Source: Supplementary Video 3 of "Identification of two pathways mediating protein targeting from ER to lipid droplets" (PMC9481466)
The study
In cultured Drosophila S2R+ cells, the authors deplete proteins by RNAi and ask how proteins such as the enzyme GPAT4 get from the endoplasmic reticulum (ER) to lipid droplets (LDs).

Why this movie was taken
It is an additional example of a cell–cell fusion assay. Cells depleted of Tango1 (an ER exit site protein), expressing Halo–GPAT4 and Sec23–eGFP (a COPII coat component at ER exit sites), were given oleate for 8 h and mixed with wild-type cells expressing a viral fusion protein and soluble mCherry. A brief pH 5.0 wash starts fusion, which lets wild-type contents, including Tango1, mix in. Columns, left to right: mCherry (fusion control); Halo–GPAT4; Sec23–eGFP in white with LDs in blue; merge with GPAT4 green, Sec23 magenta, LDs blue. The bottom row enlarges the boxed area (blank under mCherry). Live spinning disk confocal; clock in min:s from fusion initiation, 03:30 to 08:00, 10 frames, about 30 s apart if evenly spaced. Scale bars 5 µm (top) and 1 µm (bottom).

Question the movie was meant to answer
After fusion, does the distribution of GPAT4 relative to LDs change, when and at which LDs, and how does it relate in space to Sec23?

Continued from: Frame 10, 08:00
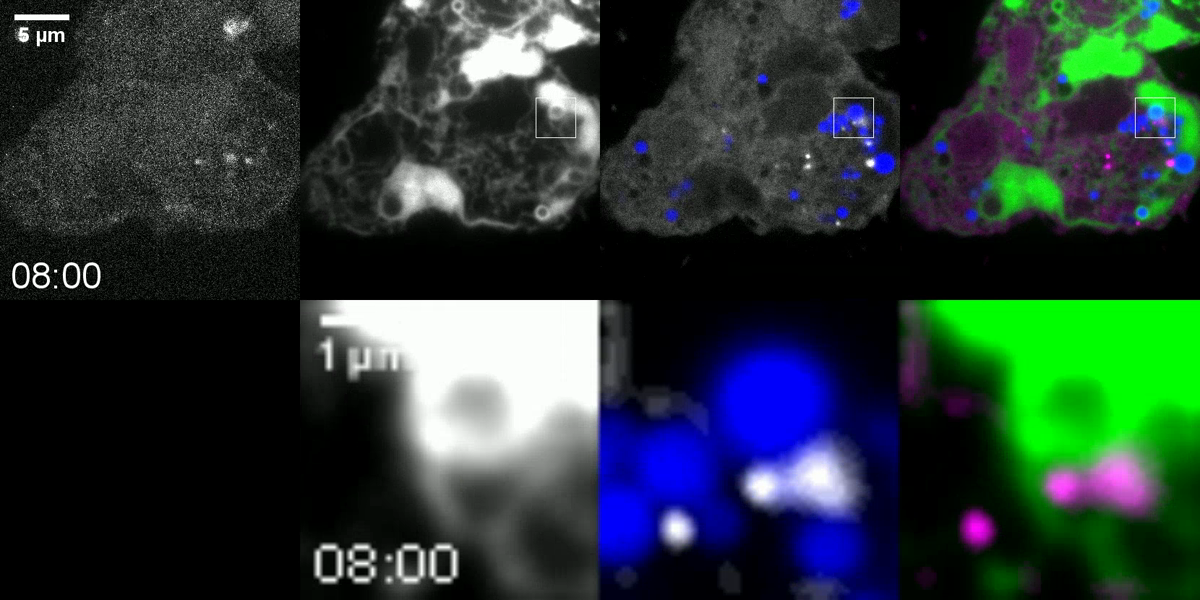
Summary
GPAT4 is anchored by a membrane hairpin, so it can occupy both the ER bilayer and a droplet's monolayer. Earlier work indicates that it reaches formed droplets through ER–droplet membrane bridges (PMC3913038). From 03:30 to 05:30, GPAT4 filled the ER network and dense ER masses but left the enlarged droplets without rims, although GPAT4-rich ER lay within about a micrometre. Two large Sec23 bodies each adjoined a large droplet throughout; the study's description of its companion example reports that Tango1 depletion makes Sec23 accumulate on select droplets.

At 06:00 a GPAT4 rim appeared around the largest boxed droplet (about 1.6 µm), brightened more than threefold on display by 06:30 and persisted to 08:00. Because the droplet was already large, this fits delivery to an existing surface, probably through a newly opened bridge. Far-side droplets stayed rimless, as did the droplet (about 1.8 µm) at the second Sec23 body, which gained no distinct bright ring. A smaller droplet near the lower cell edge was faintly outlined from about 05:00 and had a sharp, bright ring by 07:30. The ER mass beside the boxed droplet enlarged or moved closer, so wrapping or spillover may add to the first rim.

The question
The movie answers this partly. GPAT4's distribution does change: the largest boxed droplet lacks a rim from 03:30 to 05:30, gains one at 06:00 and keeps it to 08:00, clearest at 06:30 and 07:30. The lower-edge droplet has a clear ring at 07:30 and 08:00, while its earlier outline cannot be told from ER wrapping. Other droplets do not load, so loading is selective.

Sec23 adjoins the first droplet before and throughout loading, consistent with entry near an exit site. However, GPAT4 is brightest toward the ER mass, and Sec23 also lies beside rimless droplets, so the entry point is unresolved. Causation by Tango1 is not shown, because Tango1 is not imaged. Soluble mCherry is already about four times the cell-free signal at 03:30 and stays flat, whereas it about doubles in a recipient cell of the companion example between 00:30 and 07:00. Here mixing may have finished before the first frame, or the signal may be partly autofluorescence.

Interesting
First, Sec23 contact and droplet size together do not predict loading. Two large droplets each carry a lasting Sec23 body, yet only one gains a bright ring, and a 1 µm droplet without a visible large body also gains one. Each droplet may need its own bridge, opening at its own time. Selectivity is fairly secure in this plane; its cause is not. Longer, fast volumetric imaging, followed by electron tomography of the same droplets, could test this.

Second, the first Sec23 body holds steady to 06:00, then dims after the rim forms, while the second body stays steady, so bleaching is not the cause. Its partial recovery at 07:30 follows the droplet's apparent size, so vertical movement may explain it; remodelling by returning Tango1 is a low-confidence alternative. Volumetric imaging with tagged donor Tango1, and fusion with Tango1-depleted partners, would test it.

Third, GPAT4-rich ER partly surrounds a round compartment lacking droplet signal in the lower ER mass (04:00 to 08:00), so a GPAT4 outline alone need not mean monolayer loading. I am moderately confident. Co-imaging a bilayer-spanning ER protein, which should not enter the monolayer, would separate wrapping from loading.

